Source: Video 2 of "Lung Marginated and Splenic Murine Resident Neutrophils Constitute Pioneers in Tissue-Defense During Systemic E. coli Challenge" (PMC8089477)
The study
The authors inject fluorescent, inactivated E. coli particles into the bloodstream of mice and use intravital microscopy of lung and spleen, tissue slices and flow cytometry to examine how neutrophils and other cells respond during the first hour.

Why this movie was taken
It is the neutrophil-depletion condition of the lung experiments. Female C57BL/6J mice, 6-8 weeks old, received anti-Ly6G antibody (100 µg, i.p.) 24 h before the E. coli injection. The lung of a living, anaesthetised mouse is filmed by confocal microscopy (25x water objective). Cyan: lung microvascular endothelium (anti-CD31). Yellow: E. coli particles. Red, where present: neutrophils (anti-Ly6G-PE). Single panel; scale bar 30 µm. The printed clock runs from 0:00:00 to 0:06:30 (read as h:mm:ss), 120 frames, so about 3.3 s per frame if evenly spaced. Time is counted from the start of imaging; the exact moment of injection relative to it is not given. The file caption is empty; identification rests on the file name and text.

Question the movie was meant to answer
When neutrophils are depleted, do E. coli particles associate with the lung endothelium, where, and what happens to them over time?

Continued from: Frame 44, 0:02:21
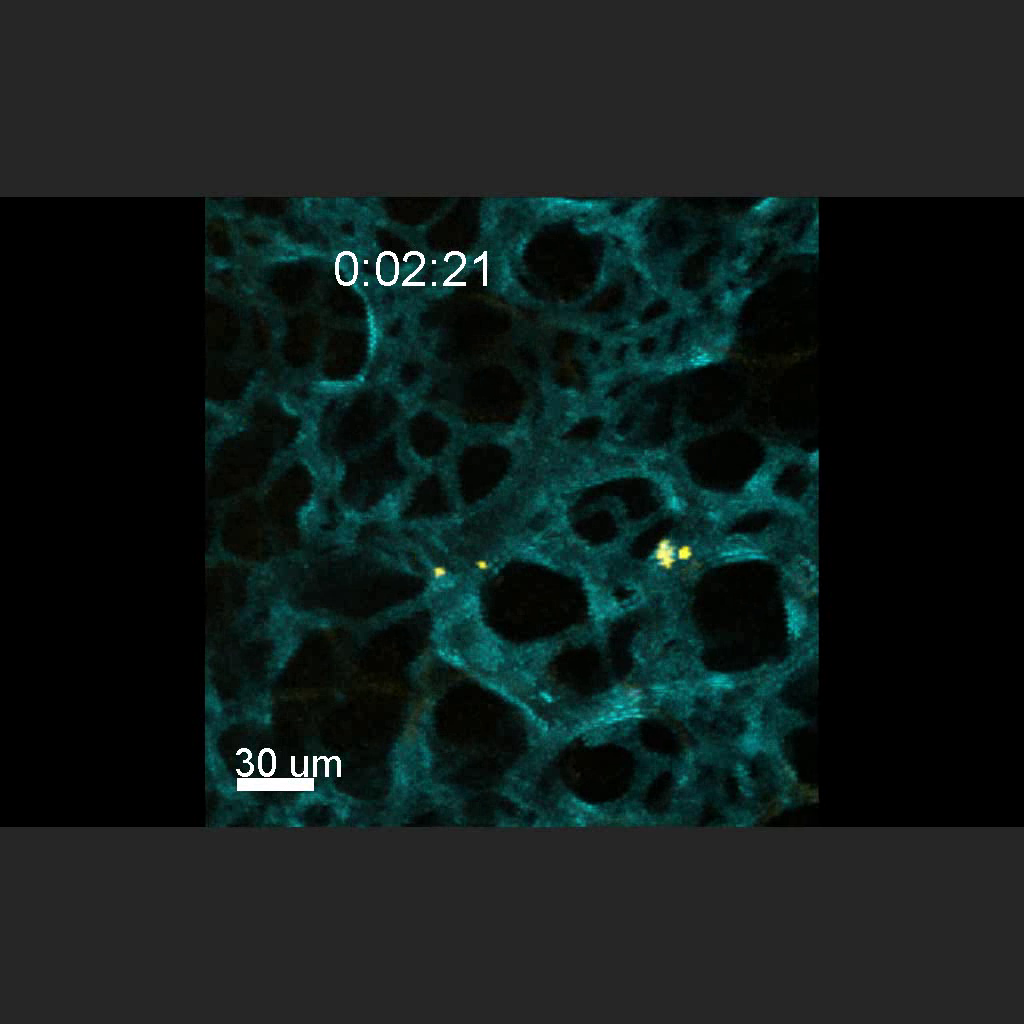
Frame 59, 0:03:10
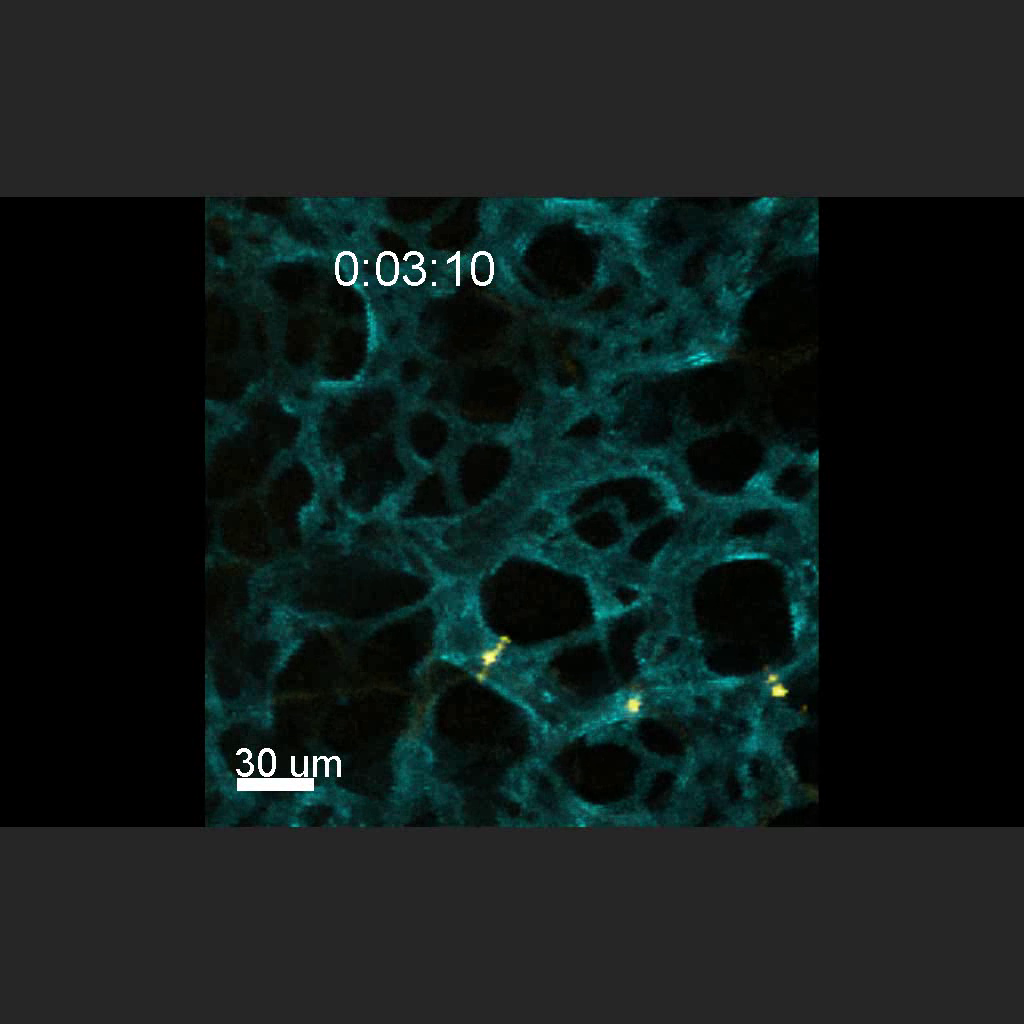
The capillary bed has released the large E. coli accumulation, which remained between the divided and rectangular airspaces through 2:24 and was gone by 2:27. Its hold, about 20 s from its first arrival with about 15 µm of creep, is therefore the longest by bright bacteria so far. Bacteria then came in small batches, with almost none in view at 2:31 and from 2:41 to 2:44, and no bright deposit stayed at one site. At 3:10 a chain about 19 µm long crosses the septum below the central airspace. It may be particles in file, or one moving particle recorded repeatedly during scanning.

CD31-bright patches appeared above the central airspace at 2:44, in the septum to its right at 2:47–2:50, and beside the divided alveolus from 2:54 until they faded by 3:07. They may be one travelling object or several, and they carried few or no particles, which supports mobile CD31-bearing cells or platelet aggregates that do not always hold bacteria.

The faint deposit in the lower vessel band persisted from 1:38 through 3:07, about 90 s, far longer than any bright clump. It has again resembled dim E. coli since about 2:41, so a small retained particle or a particle-bearing cell fragment is plausible, though residual Ly6G is not excluded. A new bright particle lies about 5 µm from it at 3:10.

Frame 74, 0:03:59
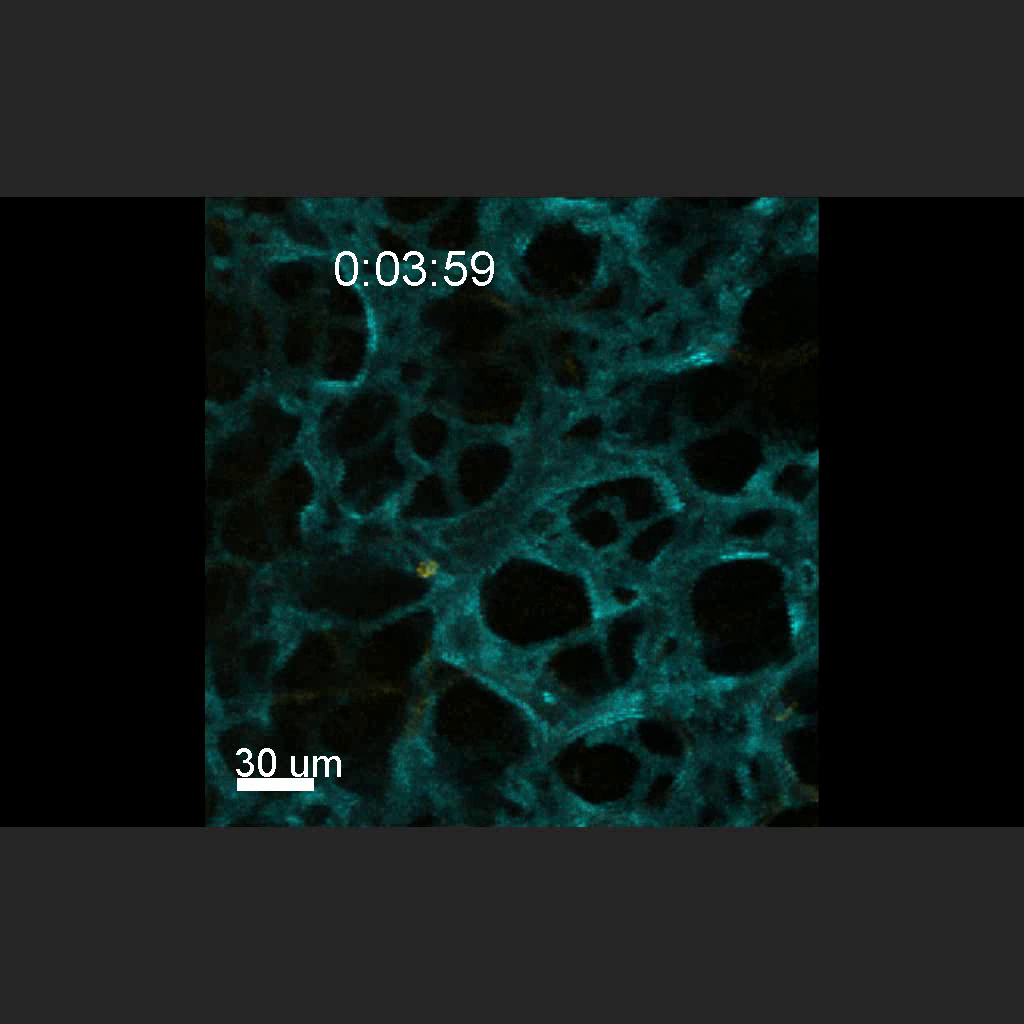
The capillary bed has cleared the E. coli batch again, with no accumulation on the endothelium. All three groups from 3:10, including the chain below the central airspace, had left their sites by 3:13, and nothing bright was in view from 3:17 to 3:30, the longest gap so far. Two particles crossed at 3:33 and were gone by 3:36. Arrivals then built up from two at 3:43 to about five spread across the mesh at 3:53, fell to two at other sites by 3:56, and had left by 3:59. The vessel outlines barely change, so intermittent delivery and onward flow remain the simplest explanation.

The faint deposit in the lower vessel band disappeared abruptly between 3:07 and 3:13, as the 3:10 batch passed. Its appearance and sudden loss argue against fixed autofluorescence. It was probably dislodged or carried off, so even the longest hold here was reversible.

The main deposit now is dim, mottled and about 8 µm across, in the septum left of the central airspace. It could be an unlabelled phagocyte carrying bacteria or a loose aggregate slightly out of focus. It lies about 4 µm from the 3:43 particle, but that site was empty at 3:49, so reuse of a route fits better than retention. Faint reddish patches that keep their places are probably autofluorescent tissue, not neutrophils.

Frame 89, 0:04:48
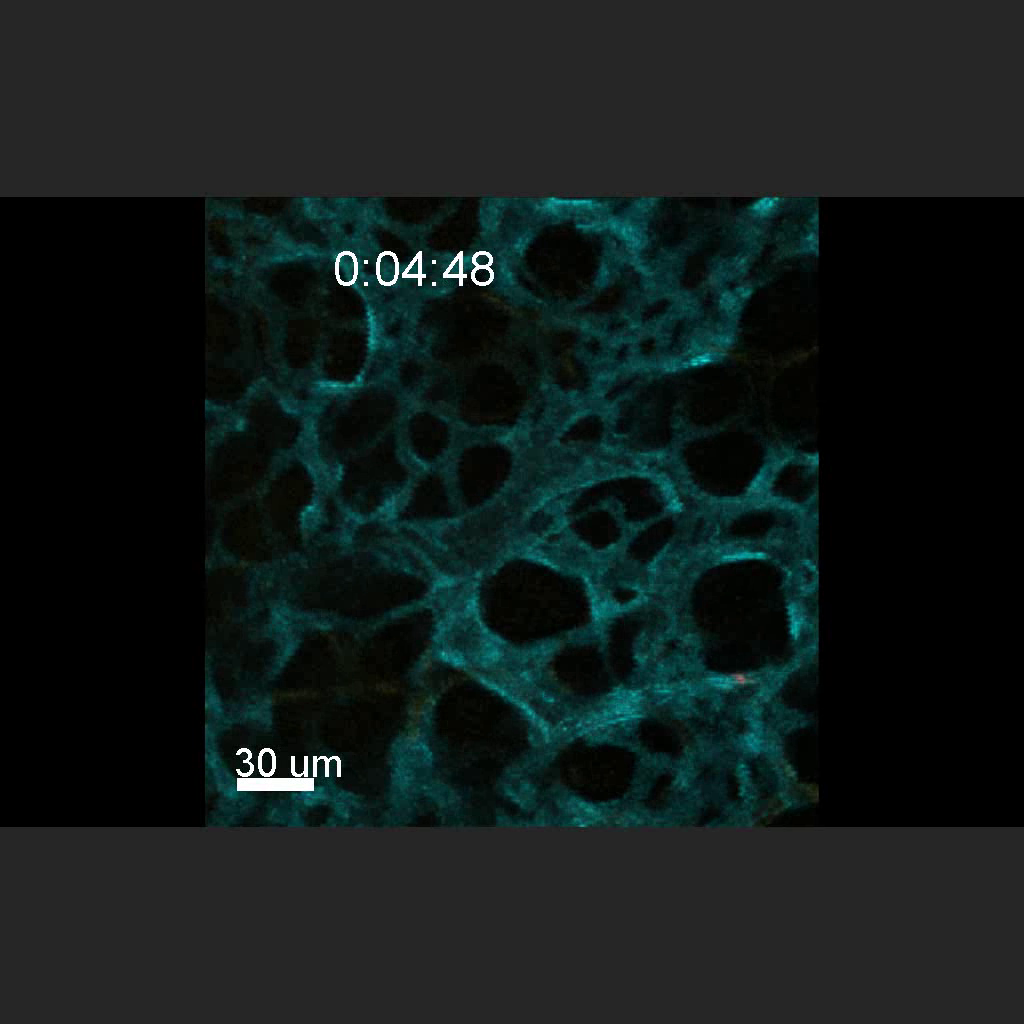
A small Ly6G-positive object has moved along the rectangular airspace and settled in the septum below it. It travelled about 7 µm down the left wall from 4:09 to 4:12. Two spots further along at 4:15 are either one moving object scanned twice or two objects. From 4:19 to 4:48 one stays within about 2 µm, on the same CD31-bright stretch of wall that held an E. coli clump from 0:26 to 0:36, so the segment is probably narrow or sticky enough to stop more than one kind of object. Slow travel followed by arrest resembles neutrophil margination, so depletion may be incomplete. However, the spot is only several micrometres across and faint, so a neutrophil fragment, a partly sectioned or antibody-masked cell, or an antibody aggregate is equally possible. It carries no evident E. coli.

The bright bacteria still show no such retention. Three particles at 4:02, one at the far-left septa at 4:09, two at 4:29 and two near the upper edge at 4:35 were each gone from their sites a frame later, apart from a dim remnant of one at 4:32. A mottled deposit roughly 8 µm across near the broad vessel band at 4:22 also left at once; it could be a loose aggregate or a particle-bearing unlabelled leukocyte. None remains from 4:38 to 4:48, consistent with flow clearing them while delivery has become sparse.

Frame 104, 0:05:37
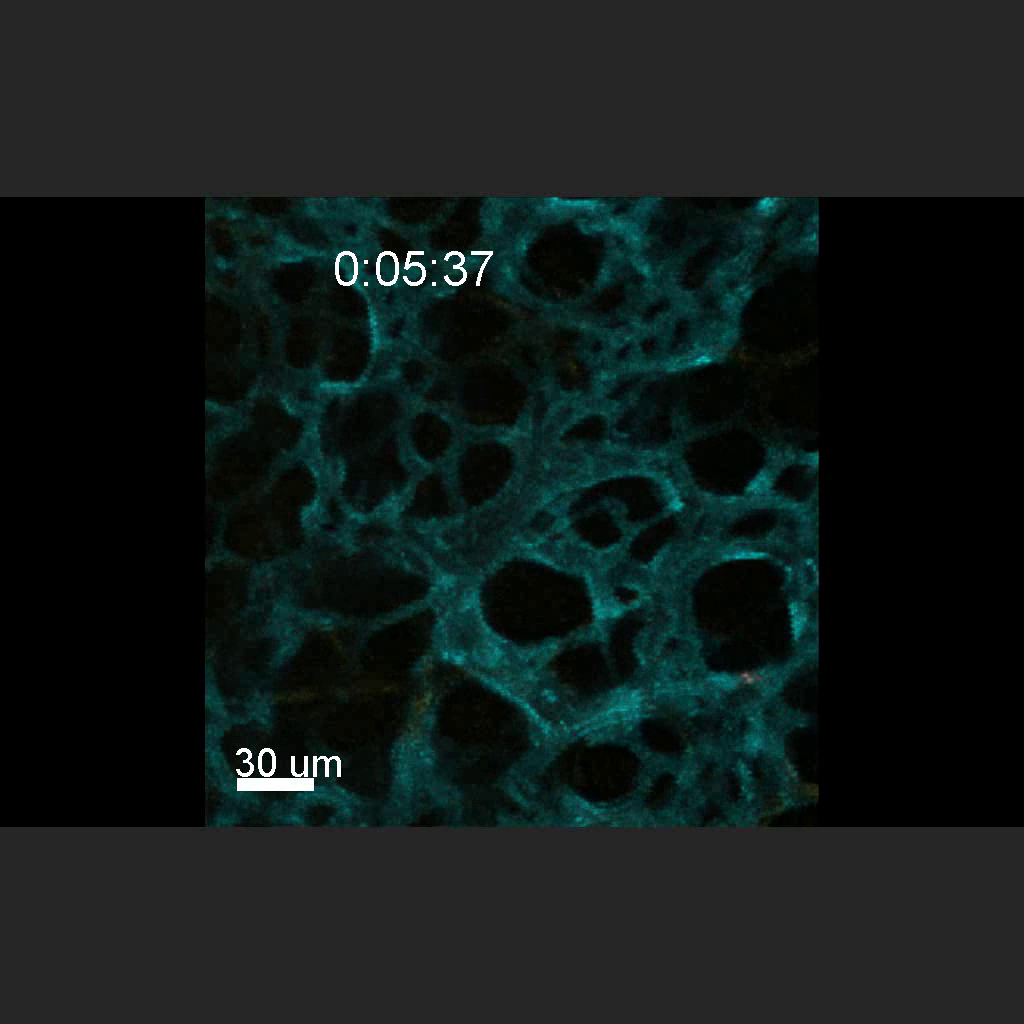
The capillary bed receives few E. coli now, and those that arrive still pass through. One particle lay in the septum between the divided and rectangular airspaces at 4:55, an elongated clump about 17 µm long lay in the lower vessel band at 5:01, two particles lay along the broad vessel band at 5:14, and one bright particle about 7 µm across lay above the divided alveolus at 5:34. Each had left by the next frame. Nothing bright was in view from 5:18 to 5:31 or at 5:37. The particles that do come are as bright as early ones, so fading does not explain the decline. Delivery to this field has probably fallen; in other work, liver macrophages capture many blood-borne bacteria (PMC13722319), but the movie cannot show where these particles went.

The Ly6G-positive object, by contrast, stays below the rectangular airspace. It has remained within about 5 µm since 4:22, some 75 s, and is dimmer at 5:37. This strengthens the case for a lodged or adherent object, perhaps a residual neutrophil or a fragment, but it shows at most a slow drift of about 3 µm along the septum and no bound bacteria. The same bed can therefore hold an object for over a minute, so perfusion alone does not strip everything, while the bright E. coli clumps seen here are not held this way.

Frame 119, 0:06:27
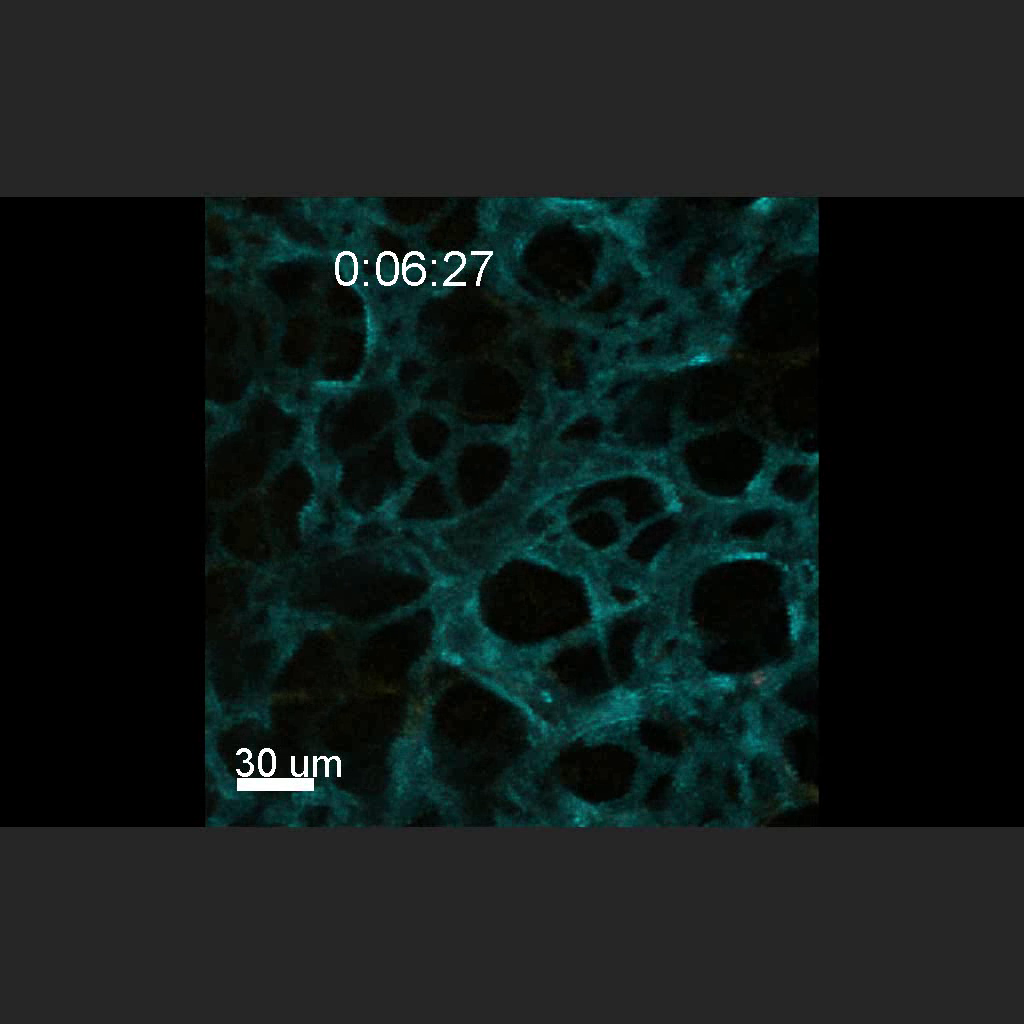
The capillary bed is still receiving an occasional E. coli particle or clump and releasing each within seconds. A clump about 7 µm long lay in the septum below the rectangular airspace at 5:41, a small particle left of the central airspace at 5:44, and a dim mottled deposit near there at 5:57; each was gone a frame later. A clump about 9 µm across at the upper edge was the only one to pause, from 6:13 to 6:17, moving about 3 µm before it left. No bright particle is in view from 6:20 to 6:27, no longer a gap than earlier ones. Particles have become rare compared with the first two minutes, while the CD31-labelled network stays in the plane, so fewer bacteria are reaching this field. Removal from the blood elsewhere, or reduced perfusion here, could explain that.

The small Ly6G-positive object remains in the septum, faint and shifted a further 4–5 µm since 5:37. Its two-minute stay with slow, steady movement in one direction fits lodging with creep, or slow crawling of a residual neutrophil or fragment. The clump at 5:41 came within about 11 µm of it and left without being captured; no visible bacteria have joined it.

No bright deposit is left on the endothelium. Whether neutrophils would have kept such particles here cannot be read from this field alone.

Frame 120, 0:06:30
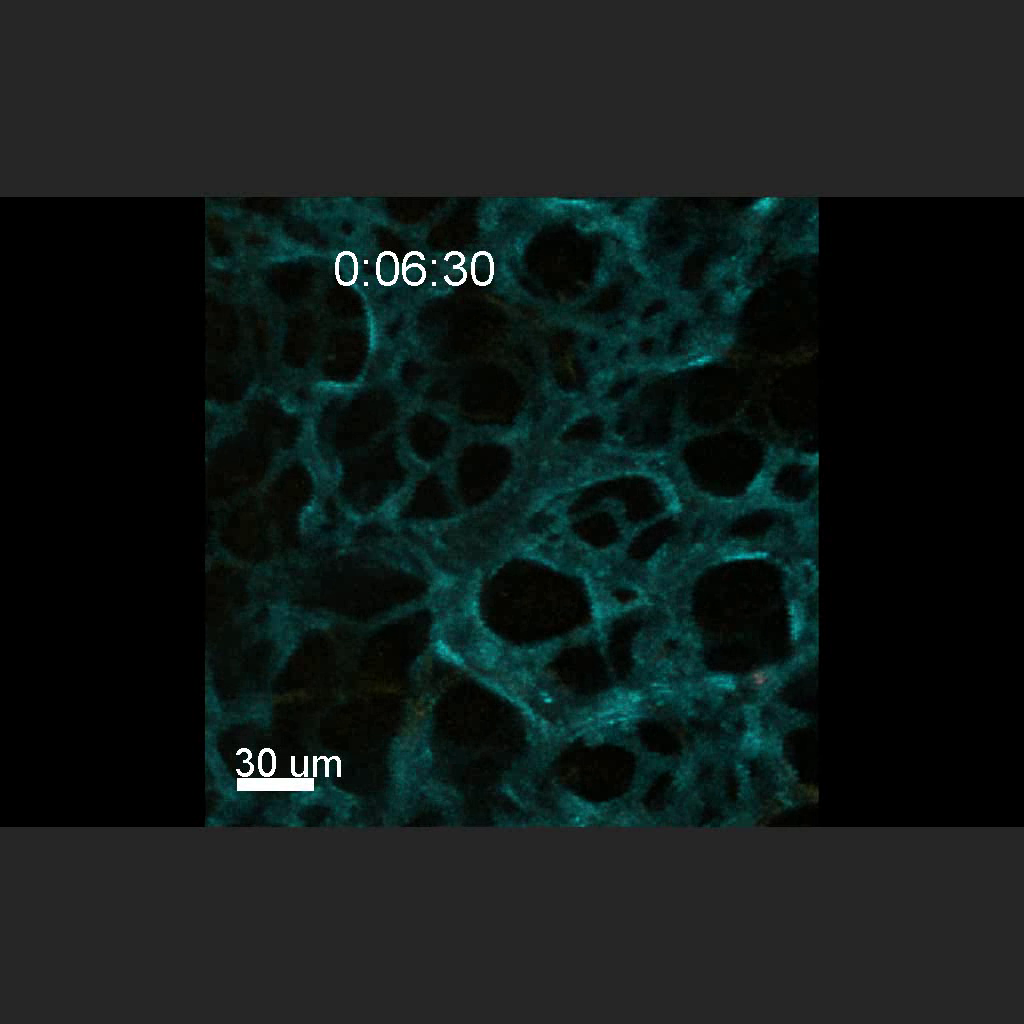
The capillary bed did not visibly change over these last 3 s: no bright E. coli particle arrives, and none is left on the CD31-positive walls. The small Ly6G-positive object is still faint and in place below the rectangular airspace, without visible bacteria, so something remains lodged or adherent there while the bacteria are gone.

The field has been empty of bright particles only since 6:20, about 10 s, and earlier gaps of that length were followed by new arrivals. The ending is therefore a pause in a thinning supply, not proof that the bacteria are exhausted. Retention in other parts of the lung, removal in other organs or reduced delivery to this field would look the same, and dim remnants or bacteria at other depths would be missed. Without an undepleted comparison, the missing retention cannot be assigned to neutrophil loss.

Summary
The alveolar capillary bed carries blood through narrow CD31-positive segments, where bacteria can pass, lodge, adhere or be captured. In a mouse given neutrophil-depleting antibody, it repeatedly received E. coli particles and let them go. About a dozen were present at 0:00, and almost all had left their sites within about 7 s. Later arrivals came in bursts, singly or as clumps, usually at new septal sites. They thinned out strongly: about 75 sightings in the first 66 s, about 20 in the fourth such period, and about 6 in the last, when most frames were empty. Late arrivals were as bright as early ones, so fading does not explain this. A few clumps paused for about 10 s, below the rectangular airspace (0:26–0:36, with a neighbour to 0:46) and on the central airspace's upper wall (1:12–1:22). The largest, up to about 15 µm long, stayed and crept between the divided and rectangular airspaces for about 20 s (2:04–2:24). One faint deposit in the lower vessel band kept its place for about 90 s (1:38–3:07), then vanished. Particles still came late (5:34, 5:41, 6:13–6:17). A small Ly6G-positive object stayed below the rectangular airspace from 4:19 to the end, creeping about 9 µm. The endothelial network kept its form, so onward flow best explains the losses.

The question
Partly answered. After depletion, E. coli particles still appear on or beside CD31-positive capillary walls, mainly in alveolar septa and along the broader vessel band, but contact is brief. Most sites were empty within one or two frames, bright clumps stayed about 20 s at most, and the one longer hold was faint, of uncertain identity and reversible. No bright deposit remained at 6:30. The movie shows transient association without lasting retention in this plane. It cannot separate adhesion from slow passage, or surface attachment from uptake, and it does not show where particles went.

Another lung movie from this study, with many Ly6G-positive cells, looks different: several deposits stay for minutes on or beside such cells. One stays at its site for over 3 min before a Ly6G-positive cell visibly reaches it, so initial arrest there may not need visible neutrophil contact. This fits a role for neutrophils in keeping particles, but two single fields cannot establish it. Isotype-treated mice, several fields, and depletion verified independently of surface Ly6G are needed.

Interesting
1. Bacteria repeatedly coincided with transient CD31-bright patches (central airspace's upper wall, 1:12–1:22; above the divided alveolus, 1:25), while other patches moved through with few or no bacteria (1:02–1:15, 2:44–3:03). Platelet aggregates or unlabelled leukocytes may carry bacteria through the lung. Confidence is low to moderate, as a depth shift could mimic this. Faster imaging with CD41 and monocyte markers, then platelet depletion, would test it.

2. The Ly6G-positive object stopped on the same wall segment that had held an E. coli clump at 0:26–0:36, and a clump passing about 11 µm away at 5:41 was not captured. It could be a residual neutrophil, a fragment or an antibody aggregate. Persistence is fairly certain, identity is not. In other work, anti-Ly6G treatment leaves some neutrophils with low or masked surface Ly6G (PMC7265525). A genetic neutrophil reporter, or intracellular Ly6G staining by flow cytometry, would distinguish these.

3. Delivery fell more than tenfold over 6.5 min. This could reflect clearance elsewhere, changing capillary perfusion or aggregation in blood. The fall is fairly certain, its cause is not. A plasma or red-cell tracer with timed blood sampling and liver and spleen counts would separate these.

